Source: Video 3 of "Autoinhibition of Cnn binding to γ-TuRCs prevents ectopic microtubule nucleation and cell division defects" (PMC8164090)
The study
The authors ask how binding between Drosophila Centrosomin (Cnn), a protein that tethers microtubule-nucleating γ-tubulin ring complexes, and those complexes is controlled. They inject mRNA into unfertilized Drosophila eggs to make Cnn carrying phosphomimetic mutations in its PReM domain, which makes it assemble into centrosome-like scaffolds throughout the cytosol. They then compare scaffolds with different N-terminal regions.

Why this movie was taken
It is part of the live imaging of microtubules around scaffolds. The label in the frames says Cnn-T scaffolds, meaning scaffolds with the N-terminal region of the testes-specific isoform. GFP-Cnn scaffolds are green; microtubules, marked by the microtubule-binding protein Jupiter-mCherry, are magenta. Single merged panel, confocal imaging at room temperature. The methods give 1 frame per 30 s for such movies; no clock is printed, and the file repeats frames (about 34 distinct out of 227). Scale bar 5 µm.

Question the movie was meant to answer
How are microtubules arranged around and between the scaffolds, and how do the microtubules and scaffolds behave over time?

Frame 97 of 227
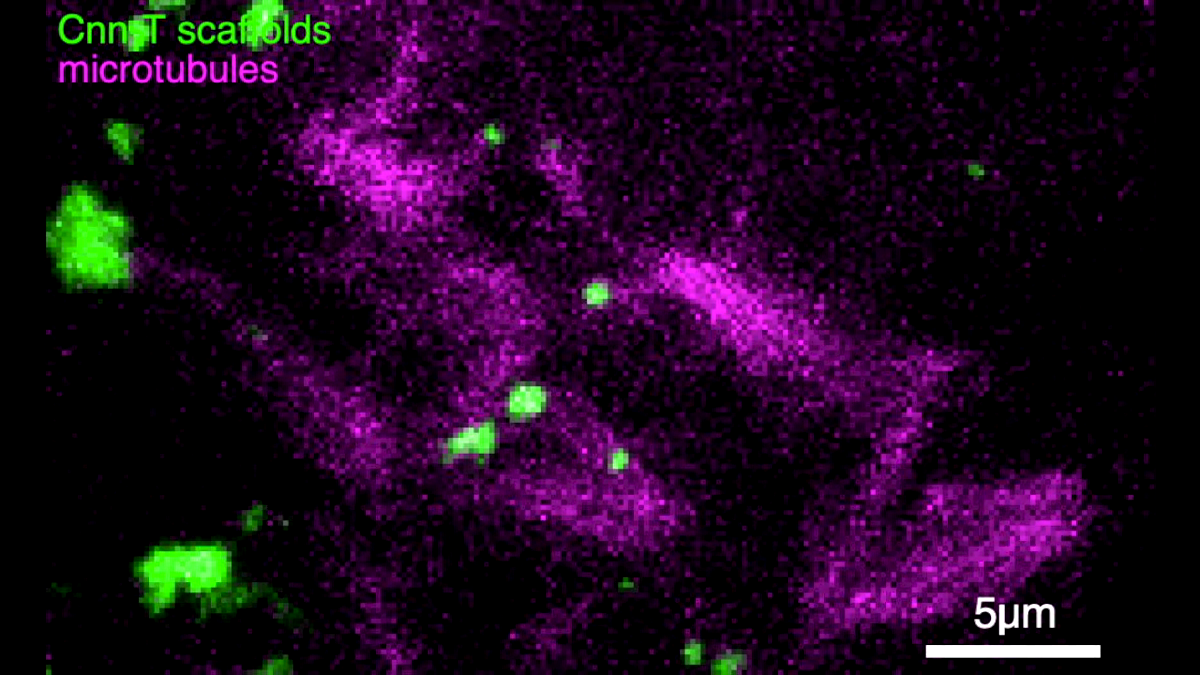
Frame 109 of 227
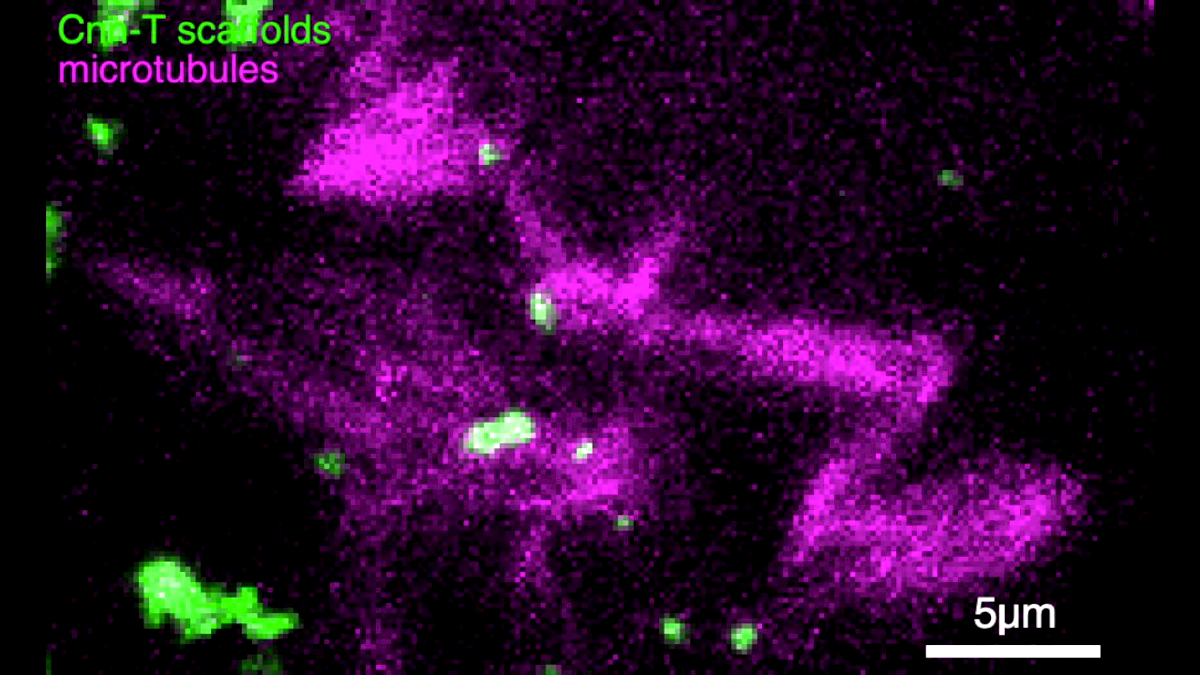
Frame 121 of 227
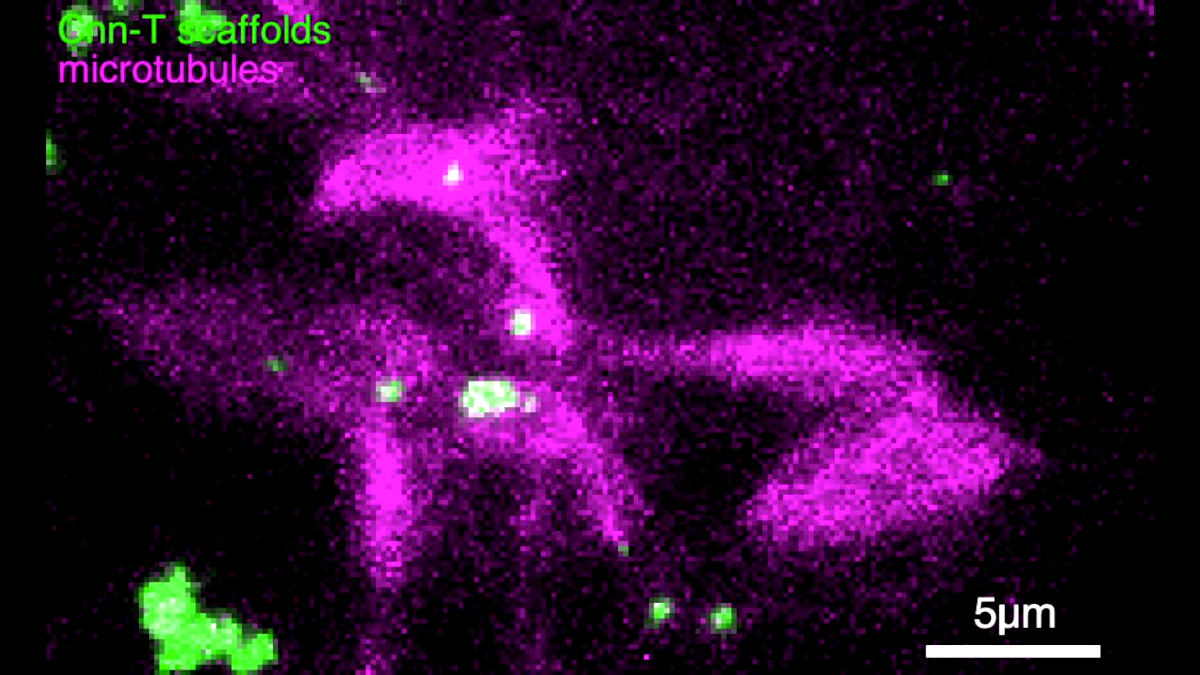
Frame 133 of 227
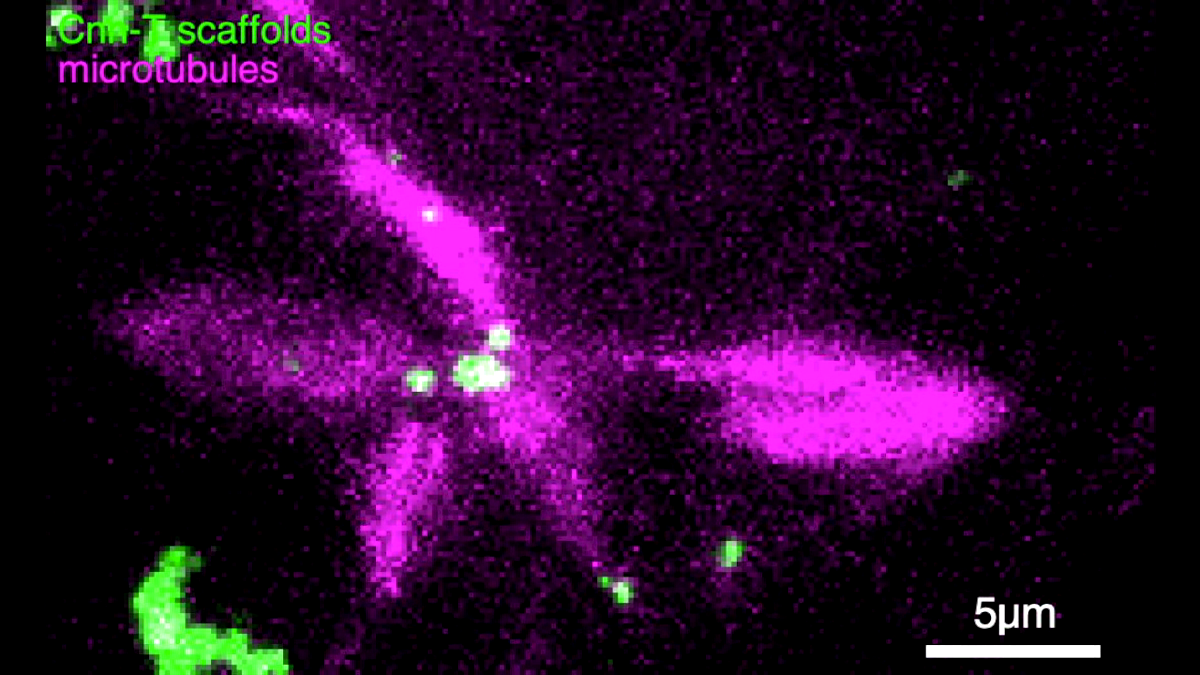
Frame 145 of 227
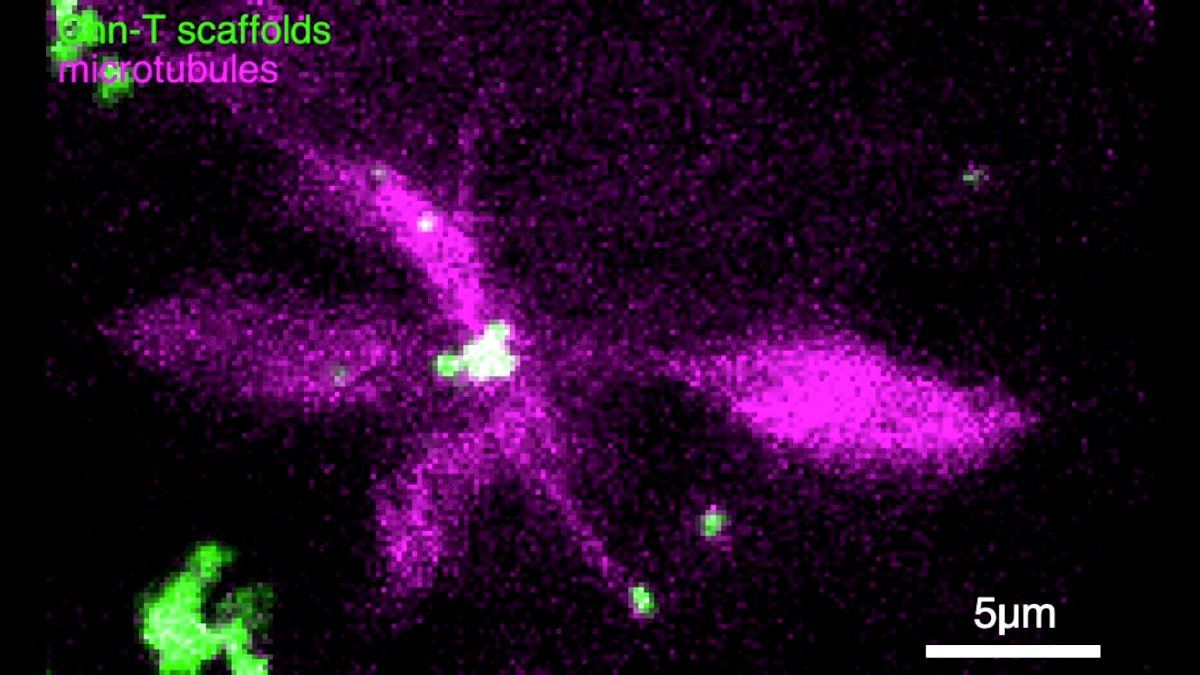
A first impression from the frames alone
A zigzag of microtubule bundles folds shut into a single two-pointed, spindle-like bundle with no visible scaffold at its hinge or poles. Seen: at 97–109 straight Jupiter tracts meet at sharp corners in a Z. At 121 two limbs are a narrow V, at 133 they lie side by side, and by 145–157 they are one spindle-shaped bundle tapered at both ends. The closing takes about 1 min at the stated frame interval, and no GFP-Cnn is visible at any corner. Inference: crosslinkers and minus-end-directed motors could zip and focus microtubules that were released from scaffolds or arose independently. The end nearer the scaffold cluster tapers toward it and is linked by faint Jupiter at 133–145, so scaffolds may still orient it. Unfertilized eggs also contain female meiotic products, so unlabelled chromatin near the bundle is another possible organizer.

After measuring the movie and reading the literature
Zigzag microtubule bundles close into one spindle shape
In one fly egg filled with artificial centrosome-like clumps, a single Z-shaped set of microtubule bundles came together side by side within about a minute into one tapered spindle shape with no clump visible at its corners or tips in the imaged plane, then faded away.

What decides the cause cannot be tested here. The movies have no z-stack, DNA, polarity or motor marker, and no egg without scaffolds. What follows is one event in one movie.

Microtubules in this egg are sparse until bundles appear in several places, peak and vanish together. Jupiter signal in the right bundle, upper-left arm, left arm and lower arms rises from frame 91 and peaks by 127, while two other regions stay low. The zigzag is one part of this transient array.

The closing is real. The file holds 19 distinct images. Upper and lower limbs go from 56 degrees apart at 103 to 3 degrees at 139. It is less like a smooth fold than the first reader wrote. The lower corner widens slightly, 38 to 44 degrees, then merges by 121. The gap between limbs stays at 4.0 um from 115 to 127, then falls to 1.4 um in one step. At 151 two ridges still remain in two of three profiles. From 115 to 139 area falls 31% and integrated Jupiter 9%, with saturation making the latter integral too low. That favours compaction over tilt through the section, without excluding it. Later signal loss shows that disassembly overlaps.

No Cnn is visible at corners or tips in this plane. From 103 to 127 the bundle has almost no excess green, while specks on bright microtubules stand out strongly. At 139-163 a nearby speck spoilt that measurement, so absence rests on the green view and distances. Vertices lie 3.6 to 9.6 um from the nearest scaffold centre. The left end points at the coalescing cluster through a faint bridge.

Other movies give limited support. The Z fold and distant poles appear in 0 of 4. Merging strands appear in 1 of 4, Video 2, where the measurable tip is only 0.7 to 2.8 um from a scaffold. That counts against scaffold-free focusing.

Crosslinkers and motors remain the likeliest cause, by inference. The authors already propose motor regulation, and their caption describes a synchronous multipolar array later organized by nearby scaffolds. Fig. 3E,F shows finished bundles with scaffolds near both ends. The closing itself is not described in the passages read.

The nearest known case is asters coalescing into bipolar spindles in fly embryos with defective centrosomes. Ectopic spindles in fly oocytes and pole coalescence in worm oocytes are related. What is left is a single clear example, in an unusual cytoplasm, of modest interest.

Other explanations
1. Arms pulled or turned by the coalescing scaffold cluster (30%). For: faint link, simultaneous rearrangement of other arms, Video 2 tips near scaffolds. Against: hinge 6.1 um and right tip 8.6 um from the nearest scaffold in plane at 127. May act together with zippering.
2. Tilt, drift or focus change of a 3D structure (12%). For: single displayed plane, scaffolds enter and leave, closing in one step. Against: area falls more than integrated signal, many scaffolds stay in view, Video 2 strands merge. Not excluded.
3. Scaffold out of plane at one or more poles (30%; compatible with any cause). No z-stack; Video 2 favours it.
4. Chromatin of a meiotic product as organizer (6%). For: unfertilized D. ananassae eggs form anastral spindles round meiotic products. Against: bundle rises and falls in step with other arms. No DNA marker.
5. Display artefact (2%). Saturation hides inner structure at 133-157, but outlines and angles are present in little-saturated frames.

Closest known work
Nearest: PMC3898610 (opened, passages). Fly embryos that fail to keep Spd-2 or Cnn at centrosomes form cytosolic asters in chromosome-free cytoplasm that coalesce into bipolar spindles. Same: several microtubule foci become one bipolar array without centrosomal organizers. Differs: fertilized mitotic embryos with chromosomes, asters rather than a zigzag. Left as new: one zigzag closing sideways in an unfertilized egg with scaffolds.
PMC8164090 (source, opened): same movie; reports the array, not the closing.
PMC6168254 (opened, passages): Subito lacking its N-terminus induces ectopic spindles away from chromosomes in fly oocytes; no folding in passages read.
PMC7328010 (opened, passages): worm oocyte bundles and pole foci coalesce into a bipolar spindle, needing kinesin-14 and ZYG-9; chromosomes present.
PMC12669969 (opened, passages): taxol-induced ectopic clusters in fly oocytes; cites RanQ69L spindle-like structures without chromosomes in frog extract.
PMC9910410 (opened, passages): anastral spindles round meiotic products and free asters in unfertilized D. ananassae eggs.
PMC10497398 (opened, passages): same group, no match in passages read.
PMC9203013 (abstract only): 14-3-3 suppresses Ncd microtubule binding away from oocyte chromosomes.

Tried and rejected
Green seen in the bundle with gain is the magenta display colour (green about 0.15 of blue) plus a saturation effect, not GFP. The '34 distinct frames' was not reproduced: 19; small changes at 31, 91, 151 and 211 look like compression refreshes. Segmentation including the left arms was unusable for area, so a bundle-only region was used. Video 2 peak counts were noisy and its lower-left bundle end repeatedly fell at x=400, so that end is not trusted; merging there rests on images. My first reading, that angle and gap close progressively, is withdrawn: the gap is unchanged from 115 to 127. Searches for spindle jackknife folding and fusion found no direct paper; such work may exist outside the open collection.

